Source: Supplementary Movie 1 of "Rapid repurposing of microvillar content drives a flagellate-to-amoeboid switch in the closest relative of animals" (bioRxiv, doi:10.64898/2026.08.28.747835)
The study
The authors squeeze living S. rosetta, a single-celled relative of animals with an apical flagellum surrounded by a collar of microvilli, into a thin space and study how the cytoskeleton responds. They use live imaging, expansion microscopy and cryo-electron tomography.

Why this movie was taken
It follows F-actin in a living cell before and during confinement, as an independent check on fixed, stained cells. The transgenic strain expresses LifeAct-mCherry, a live F-actin marker. Timelapse transmitted light and epifluorescence. Left panel: overlay, F-actin pink/magenta, transmitted light grey. Middle: transmitted light alone. Right: F-actin alone, shown inverted (darker means more signal). The methods describe a suction-driven confiner with a coverslip bearing 2 µm micropillars; cultures contain prey bacteria (Echinicola pacifica). Confinement begins at 17 s according to the caption. The printed clock runs from 0 to 217 s, about 1 s per frame. Scale bar 10 µm. Whether confinement is released before the end is not stated.

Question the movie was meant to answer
Does the distribution of F-actin or the shape of the cell change when it is confined, and if so where and how soon?

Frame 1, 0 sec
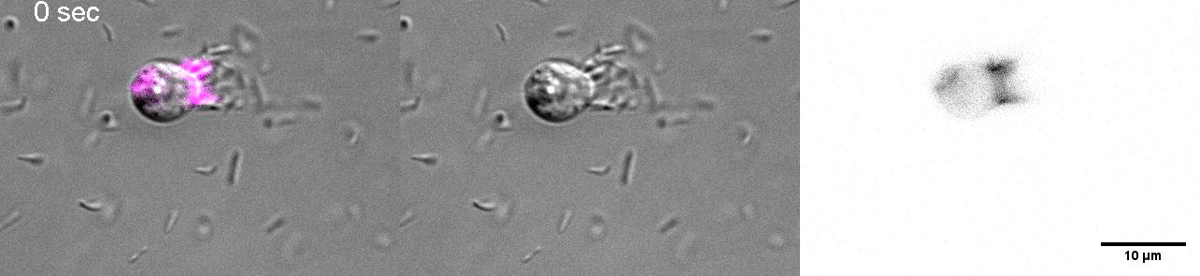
The cell is a single *S. rosetta* in its unconfined, polarized state, with F-actin concentrated at its apical feeding apparatus. In this species an undulating apical flagellum draws bacteria onto a collar of actin-filled microvilli, and they are engulfed at or near its base (PMC4012994).

LifeAct-mCherry is strongest in two patches flanking the apical pole, joined by a fainter line and extending a short way outward. This is what an optical slice through a ring of microvilli and its base would give. The rest of the body carries weak, diffuse signal, probably including unbound reporter, plus a modest patch toward the basal end whose identity is unclear. No cortical rim is resolved: signal at the body's edge is dimmer than in its interior, so any actin layer under the membrane is too sparse to see here. The body is round, smooth-edged and roughly 7–8 µm across, with refractile granules or vacuoles inside. Rod-shaped prey crowd around the collar, consistent with feeding, though the flagellum cannot be resolved and one frame cannot show its beat.

Confinement, due at 17 s, should press this cell into a gap nominally set by 2 µm pillars, far thinner than the body. The test is whether the cell merely flattens or also rebuilds its actin, at the collar or in the cortex.

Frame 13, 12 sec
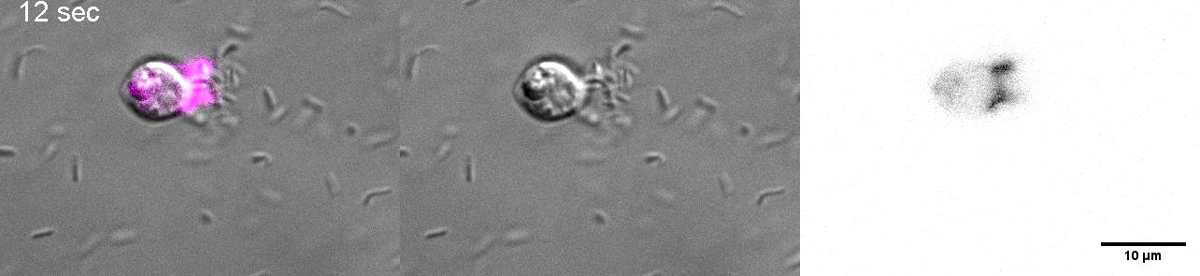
The cell holds its polarized feeding architecture through this pre-confinement baseline. The LifeAct-mCherry-marked collar base stays the dominant F-actin structure, with no lasting gain in the cortex, so these assemblies are stable over seconds, although individual filaments inside them may still turn over. The weak basal signal also persists, but it varies too much to call remodelling.

Around the collar, bacteria keep changing position while a cluster remains near the microvilli, and the free bacteria are replaced within a couple of seconds while the cell stays almost in place. Flagellar pumping may contribute, but bacterial swimming or fluid movement in the chamber could do the same, and no engulfment is resolved.

By 10–12 s, the body outline and granules look different, the basal end looks slightly pointed, and actin signal fills more of the space between the collar's flanks. A focus change or slight cell tilt is the likeliest explanation, perhaps from the descending confiner. The body has not spread, so it shows no sign of flattening yet.

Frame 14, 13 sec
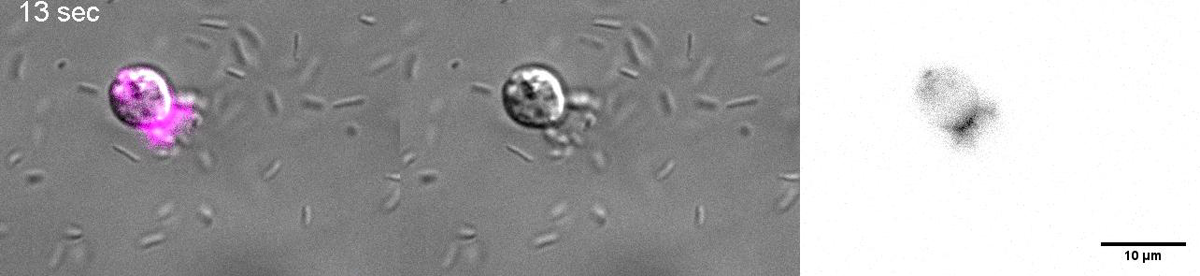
The cell swings around as one piece within a second, its apical pole turning by roughly 45° while the body shifts only slightly. The LifeAct-marked collar base keeps its place at that pole, so its new position reflects rotation of the whole cell, not actin reassembling elsewhere. A cluster of bacteria stays around the collar through the turn while the free bacteria across the field are rearranged, suggesting that at least some of the prey are held on the microvilli.

The widespread rearrangement favours fluid moving as the confiner descends, which would push or torque a loosely held cell, though flagellar thrust could contribute. The body remains round and about 7 µm wide, with no sign of compression. The two actin flanks now merge into a more continuous band and the slightly pointed basal end is gone, as expected if the collar is viewed at a new tilt. The fainter body signal looks more even, but no cortical rim has formed.

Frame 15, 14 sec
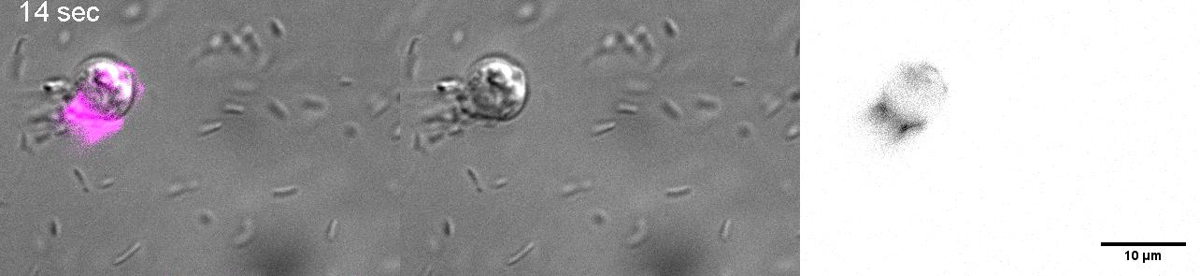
The cell is still being swept and turned as a unit: within a second its body shifts about 4 µm and its apical pole swings through roughly a quarter turn or more, without visible distortion of the body. Such displacement while the surrounding bacteria are again rearranged fits fluid driven by the approaching confiner, with flagellar thrust a possible contributor.

The collar base survives the turn. LifeAct-mCherry again resolves into two flanking patches joined by a fainter line, much as in the baseline, which supports reading the merged band at 13 s as a tilted view of the same ring, not new actin. Prey still cluster on the apical side, strengthening the case that some are held on the microvilli.

The actin that seems to lie outside the basal edge is probably cell motion between the two channel exposures, not a protrusion. The body remains round at about 7–8 µm, so neither flattening nor a cortical response is evident.

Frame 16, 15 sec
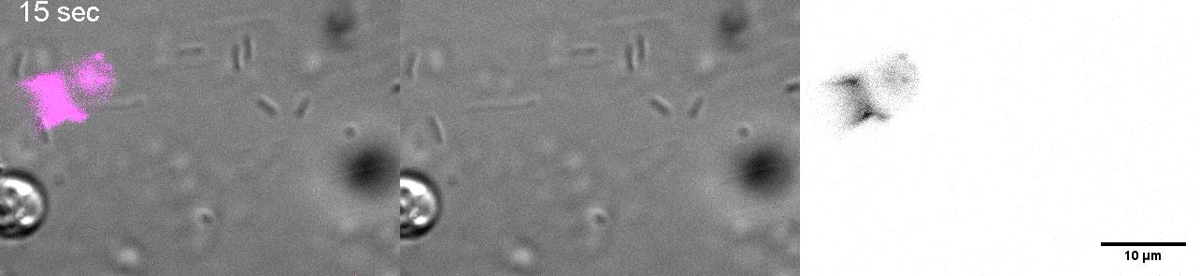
The cell is now being carried through the chamber much faster than before. The transmitted-light body lies at the field's edge, about 18 µm from the LifeAct-mCherry signal. The most likely reason is that one cell moved between the two channel exposures, because no body lies under the actin and no actin lies over the body. A second, unlabelled cell sweeping in cannot be excluded. With the free bacteria again replaced, fluid driven by the closing confiner fits better than swimming. The offset also supports the 14 s reading that the apparent basal actin was a motion artefact.

The collar keeps its organization despite this flow. Two strong LifeAct flanks, joined by a fainter band, remain on one side of the weakly labelled body, and the pole has turned only modestly. Their outward-flaring tips are probably microvillar bases seen from a new angle, perhaps with some motion blur, so new assembly need not be invoked. The visible part of the body is still round, and no cortical rim appears. With the apical side out of view, prey retention cannot be judged.

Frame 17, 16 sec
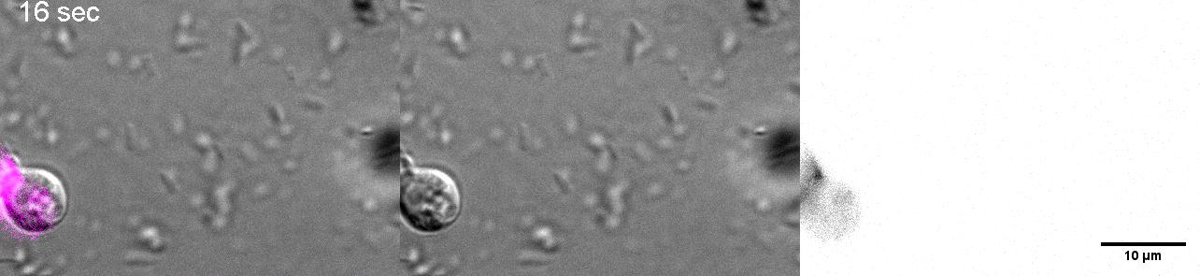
The cell has slowed and remains one intact, uncompressed unit just before confinement is due. Its body and LifeAct-mCherry signal nearly coincide again, offset by only about 1 µm, and the body sits within about 2 µm of where transmitted light showed it at 15 s. This strongly supports the reading that one cell moved between exposures at 15 s, and makes a second, unlabelled cell unlikely.

The apical pole has turned again, perhaps by about a quarter turn, carrying the collar-base actin with it. The weaker, partial collar signal is not evidence of disassembly, because the field edge cuts it off and tilt or focus could dim the rest. Small refractile bodies beside it may be retained prey or part of the collar.

A new, denser set of bacteria surrounds the cell, consistent with continued flow or a shift in focal plane. The body is still round at about 7 µm, with only diffuse actin signal inside and no cortical rim, so neither flattening nor actin remodelling has begun visibly.

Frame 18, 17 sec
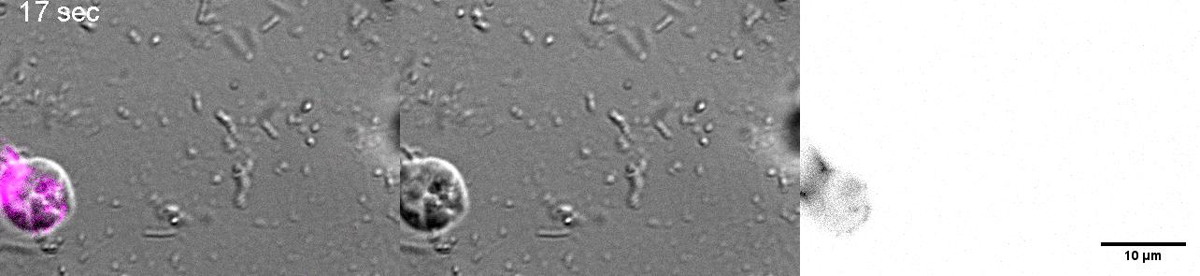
Confinement appears to be starting to flatten the cell, on schedule. Its visible body widens from about 7.5 to 8.5–9 µm within a second while staying smooth and roughly round. Its internal vacuoles or granules stand out more distinctly, and many surrounding bacteria now look sharp together, as expected if the closing gap brings everything into a thinner layer. A focus change could explain part of this, so later frames must show that the spread lasts.

The collar base remains the strongest F-actin structure. Both LifeAct-mCherry flanks are visible again, joined by a fainter band, which supports the 16 s view that the weaker, partial signal was not disassembly. A faint, broken line now follows part of the basal edge. No such rim stood out during the baseline, so it could be the first cortical actin, or only signal at the body's edge brought into focus; one frame and such weak signal cannot separate these. No blebs or protrusions are evident on the visible body.

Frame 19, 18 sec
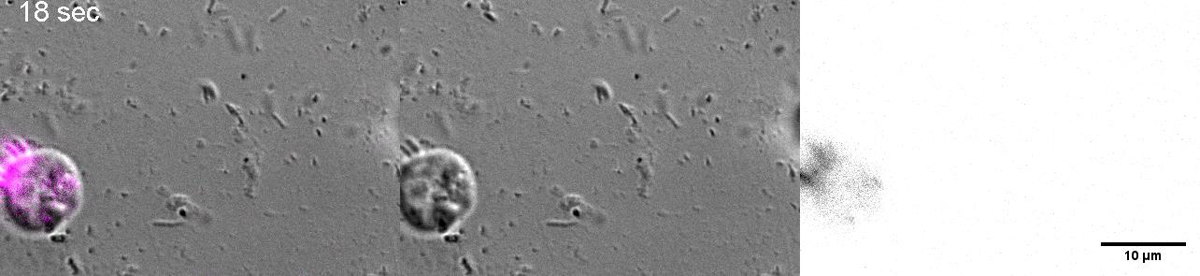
The cell keeps flattening: its outline grows from about 9 to nearly 10 µm across, extending the spread first seen at 17 s. The bacteria show reversed contrast, so focus has shifted and may exaggerate the gain. The fluid has also quietened, because much of the bacterial pattern persists and shifts about 1.5 µm with the cell instead of being replaced. This suggests that the closing gap now nearly holds cell and prey in place.

LifeAct-mCherry still marks the collar base most strongly, but its signal is out of focus across the whole cell. The faint basal line from 17 s is lost in this blur, so its disappearance says nothing for or against a new cortex. Short, finger-like structures beside the collar overlap actin signal; they could be splayed microvilli or bundles of them, or rod-shaped prey held there. One side of the body tapers toward a small particle, possibly an adhesion or tether, without clear actin enrichment. The change of shape is therefore established at this point, whereas the timing of any F-actin change cannot be judged.

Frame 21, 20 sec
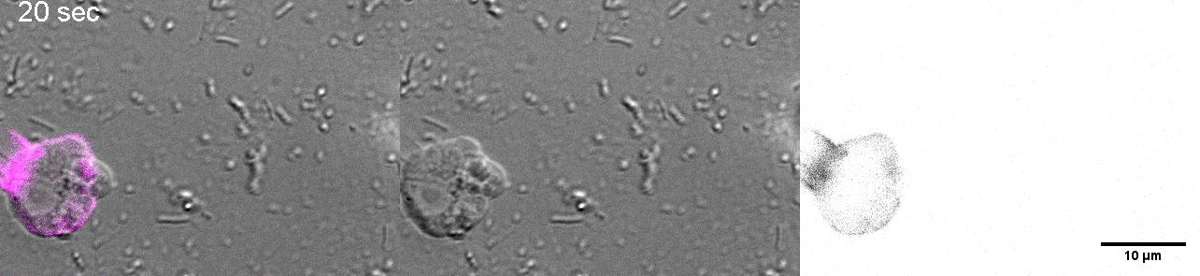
Confinement now deforms the cell abruptly, and an F-actin cortex is present. The body changes little until 19 s, then by 20 s spreads from roughly 10.5 to 12 µm and becomes lobed. A 7.5 µm sphere pressed into a 2 µm disc would be about 12 µm wide, so the cell may be near full compression.

LifeAct-mCherry outlines much of the body at more than twice the signal of the interior, whereas before confinement the edge was dimmer than the interior. Thinning lowers the interior signal and sharper focus helps, but diffuse reporter in a flat disc should not peak at the rim. New or greatly strengthened cortical actin is the likeliest reading, within about 3 s of confinement; blur at 18–19 s hides the exact moment.

On the side away from the collar, a smooth, rounded bulge reaches about 2 µm beyond the LifeAct rim. It is probably a bleb, membrane pushed off the cortex by internal pressure, although growth between exposures could exaggerate the gap. The collar remains brightest, its sharp flank flaring outward, so cortex appears while much of the collar's actin is still in place. A round, smooth region near the collar with a central spot is probably the nucleus and nucleolus.

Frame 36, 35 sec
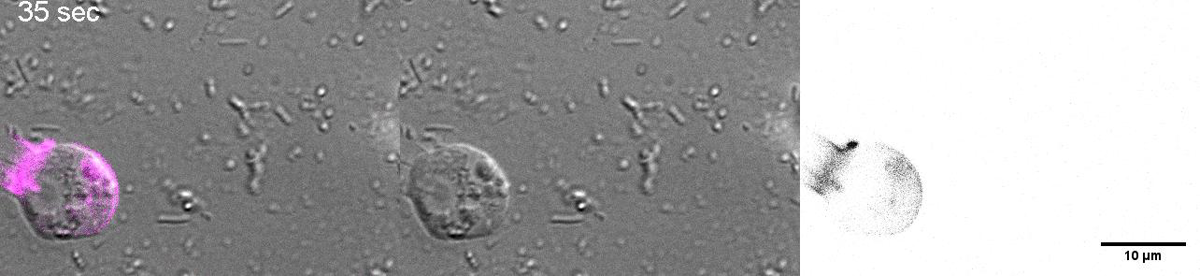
The cell is blebbing and then rebuilding cortex beneath the new membrane. The bulge from 20 s enlarges through 25 s with little LifeAct-mCherry at its rim, so its actin-poor state was not just growth between exposures. Granules move into it as it broadens, consistent with pressure-driven cytoplasmic flow.

From about 28 s, the actin-poor bulge shifts along one lateral flank while F-actin appears on the rim exposed earlier. The old actin boundary inside it fades. By 35 s, the bulge has merged into a rounder outline with a strong actin arc opposite the collar. This order suggests membrane detaching at one side while cortex reassembles behind, as in circus-like blebbing of other cells. It also argues against mere refocusing.

The collar begins to change too. One flank becomes a bright streak about 2 µm long that bends from the microvilli along the body's edge. It may be microvillar actin folding or being drawn under the membrane. The collar side's share of the reporter drops from about half at 28 s to roughly 40%, while the cell's total stays steady. This fits actin passing from collar to cortex, although the movie does not follow individual filaments. Bacteria remain largely in place and the body stays about 12 µm wide, so the gap is probably stable.

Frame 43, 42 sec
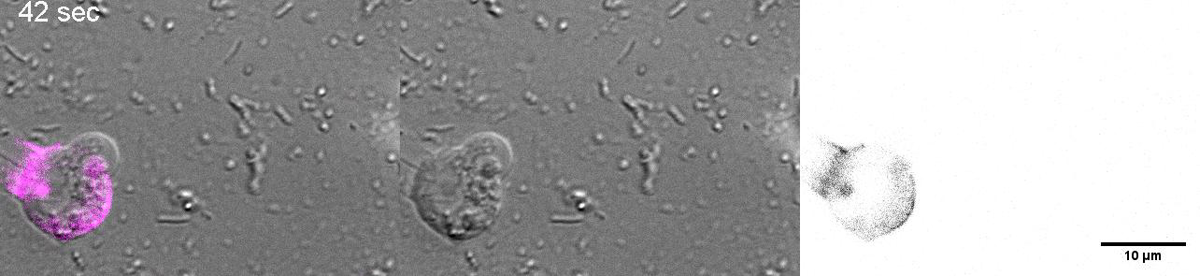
The cell forms a second bleb, at a new site beside one collar flank. The outline stays rounded through 38 s, then a smooth bulge is present by 40 s and has grown to about 2 µm by 42 s. Its rim lacks visible LifeAct-mCherry, as expected for membrane that has lifted off the cortex or escaped through a break in it. It overlaps the end of the former actin arc, where F-actin was already thinning toward the collar, so weak local cortex probably gave way.

Meanwhile the actin-lined side opposite the collar strengthens and draws in by roughly 1 µm. With most bacteria fixed in place, this suggests cortical contraction, possibly by myosin, pushing cytoplasm into the bleb, rather than further squeezing. Because this bleb arose separately, "circus-like" now fits only the first one's movement.

The bright streak on one collar flank fades between 39 and 42 s, while an actin patch reaching about 1 µm into the body beside the other flank becomes compact. Both lie where microvillar actin meets the body, so they may be collar actin being drawn in, although folding could look similar. A thin, straight filament now projects from the collar region. It is probably the flagellum, still extended although the cell has been flattened.

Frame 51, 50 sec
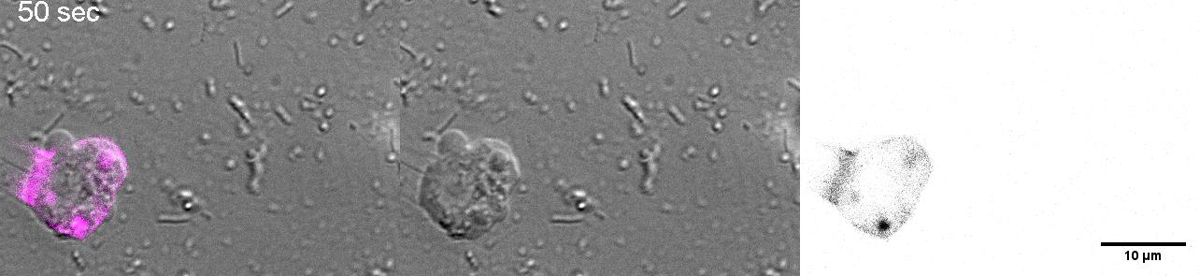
The second bleb matures as the cell rebuilds cortex beneath its membrane. Its rim is still actin-poor at 43 s, gains faint LifeAct-mCherry from 45 s, and is clearly lined by 49–50 s. The bleb broadens, carrying granules and the actin-rich rounded body outward, but persists as a lobe without retracting. The short lag repeats the first bleb's sequence and supports local reassembly.

A third, actin-poor bleb appears between this lobe and the collar, faintly by 47 s and reaching about 2 µm by 50 s. With bacteria still largely in place, internal pressure probably escapes through another weak site as the previous bleb gains a cortex.

LifeAct gathers progressively into a compact focus just inside the flank opposite the second bleb while the older cortical arc thins. The focus holds roughly 15% of the cell's reporter by 50 s. Actin may be drawn together, perhaps by myosin; local polymerization or actin around a vacuole could also explain it.

The collar is shrinking: its band narrows, its flanking streaks weaken, and its side of the cell now holds only about a third of the reporter. The apical margin has also withdrawn about 2 µm since 20 s, exposing more of the probable flagellum.

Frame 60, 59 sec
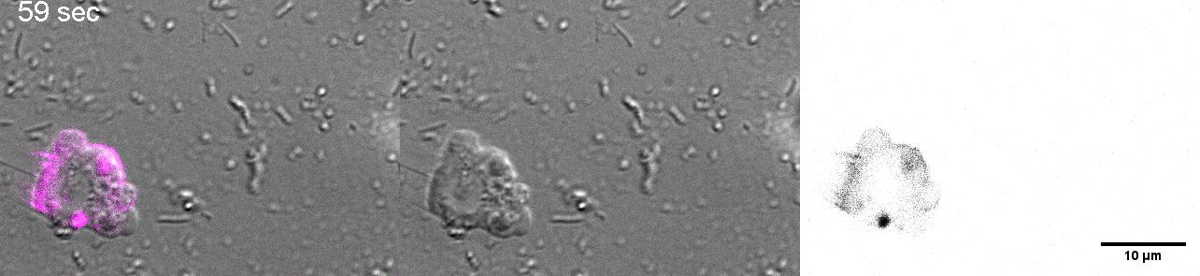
The cell keeps blebbing, and the weak site has moved back to the side opposite the collar. By 52 s a smooth, actin-poor bulge pushes past the LifeAct-mCherry-lined edge. Granules enter it from 53–54 s, and by 56 s a second smooth lobe opens alongside, closer to the compact actin focus. By 59 s these lobes span much of that edge, while the old boundary beneath them breaks up into faint, scattered signal. With most bacteria still in place, cytoplasm is probably being driven through failing cortex.

The focus stays bright and sharpens as the nearby arc thins. Actin drawn towards it could leave the adjacent cortex weak, though the movie cannot show which comes first.

The third bleb, beside the collar, stays almost unlabelled until about 55 s, then gains diffuse LifeAct by 58–59 s. This may be early cortical assembly, but incoming unbound reporter could look similar; the delay is longer than in the second bleb. The collar band persists.

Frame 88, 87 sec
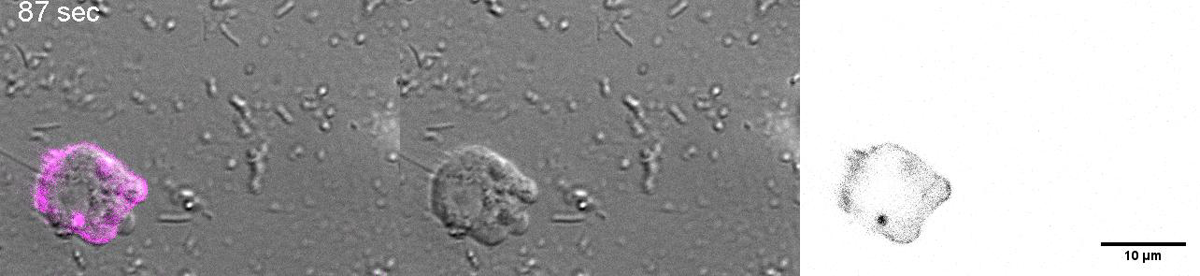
The cell now completes bleb cycles, pulling lobes back in after rebuilding cortex beneath them. The lobe opposite the collar shoots out about 2 µm by 62–64 s with almost no LifeAct-mCherry at its tip. Diffuse signal fills it by 68 s, a rim forms by 73–78 s, and it then narrows to a small, strongly lined knob by 87 s. Fast, actin-poor growth followed by slower, actin-lined withdrawal fits pressure-driven expansion and then cortical contraction, probably by myosin.

The third bleb, beside the collar, also gains a rim and flattens into the outline, supporting the 59 s reading of early cortex assembly there.

As the first lobe shrinks, a new actin-poor bleb opens near the compact focus by 74–76 s. It is lined by 87 s, when another unlabelled bulge appears beside it. Pressure probably keeps finding fresh weak sites, since most bacteria stay in place.

The focus persists but holds only about half its peak signal, and a second spot flashes up between it and the collar at 72–78 s. The collar now bears only a short fringe, and its band thins as the rim elsewhere becomes nearly continuous. This fits retraction of microvilli with their actin passing to the cortex, though transfer is not tracked directly. The probable flagellum stays extended from the collar side and changes angle.

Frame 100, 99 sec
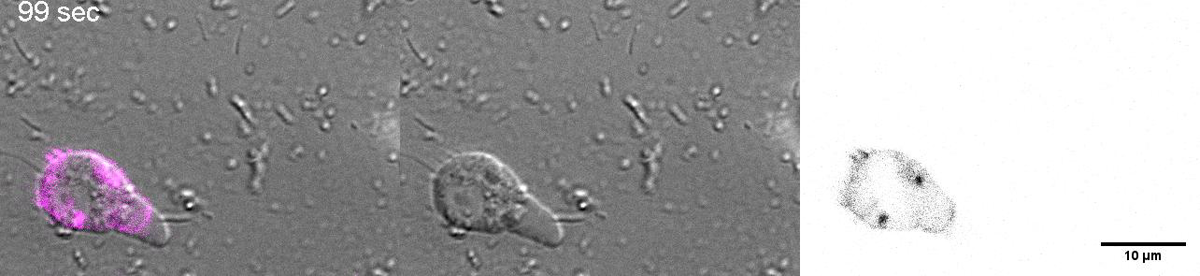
The bleb that was just emerging at 87 s becomes the cell's largest outflow, turning the disc into a teardrop. By 91 s it is a smooth bulge about 4 µm wide that lacks even diffuse LifeAct-mCherry. Reporter then fills it from 93 to 97 s, and granules follow. The delay suggests that clear fluid escaped first, with the old cortex or a narrow neck probably holding back the rest of the cytoplasm.

By 99 s a faint LifeAct edge crosses the protrusion while an actin-poor tip extends up to 3 µm beyond it. New membrane has probably bulged ahead of a forming cortex, repeating the bleb cycle outward along one axis; growth between exposures may widen the gap. The actin-lined knob and neighbouring lobe merge into the body's tapering outline, perhaps feeding this outflow.

A second compact LifeAct focus condenses from a diffuse patch along the opposite flank at 97–99 s, while the first persists. Local contraction or assembly could produce it. The collar band and the presumed nucleus stay behind, and most bacteria remain in place, so the cell is deforming rather than travelling.

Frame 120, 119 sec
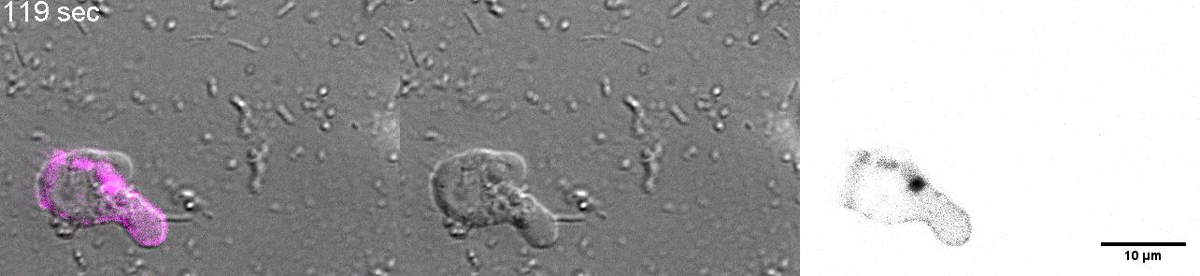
The cell caps its long protrusion with new cortex, begins to pull it back, and opens another outlet beside the collar. The protrusion is longest at about 106 s and has withdrawn roughly 1 µm by 119 s. The LifeAct-mCherry edge crossing it at 99 s dissolves as diffuse reporter enters the tip, so it was a temporary barrier that broke down. A rim forms from 112 s and is clear by 119 s, while the neck narrows. Withdrawal thus begins as the rim assembles. Granules remain behind the neck, so the cortex or neck probably sieves the cytoplasm.

From about 109 s, a smooth, actin-poor bleb rises between the collar and the second focus, reaching about 2 µm. A LifeAct band remains along its base, as expected when membrane lifts off an intact cortex. Sealing the first outlet may redirect pressure here.

The second focus intensifies beside this band to nearly a fifth of the cell's reporter, while the first fades almost completely by 119 s. Such foci are therefore temporary assemblies, perhaps contractile, though movement of actin between them is unproven. The collar band fades over the same interval, from about a quarter of the reporter to about 15%, so collar actin continues to disperse or be reused. Most bacteria stay in place.

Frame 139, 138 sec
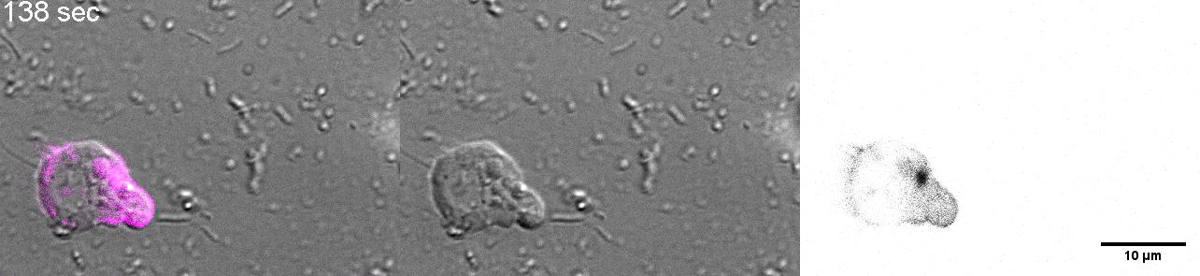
The cell continues retracting its long protrusion, bringing this outflow's bleb cycle toward completion. The tip withdraws steadily, roughly another 2.5 µm by 138 s, behind a LifeAct-mCherry rim that strengthens as it moves. The neck shortens and broadens, and granules reach the protrusion's base, so the earlier sieving was temporary. Cortical contraction, probably by myosin, fits this slow pullback of about 0.1 µm per second.

The bleb beside the collar, still nearly unlabelled at 122 s, fills with reporter by 125–128 s as the actin band along its base breaks up. The side near the second focus then gains a faint rim and rounds into the body, while the rest of that edge stays weakly labelled.

As the protrusion shortens, an actin-poor bleb opens in the notch at its base by 132 s. Reporter enters it by 135 s, and a line of actin appears there by 138 s. Retraction may push fluid through this weak site. The second focus softens slightly.

The collar's actin is now largely dispersed: only a thin, broken band remains, and its side of the cell holds about a tenth of the reporter near 130 s, although the total is unchanged. Most bacteria stay in place.

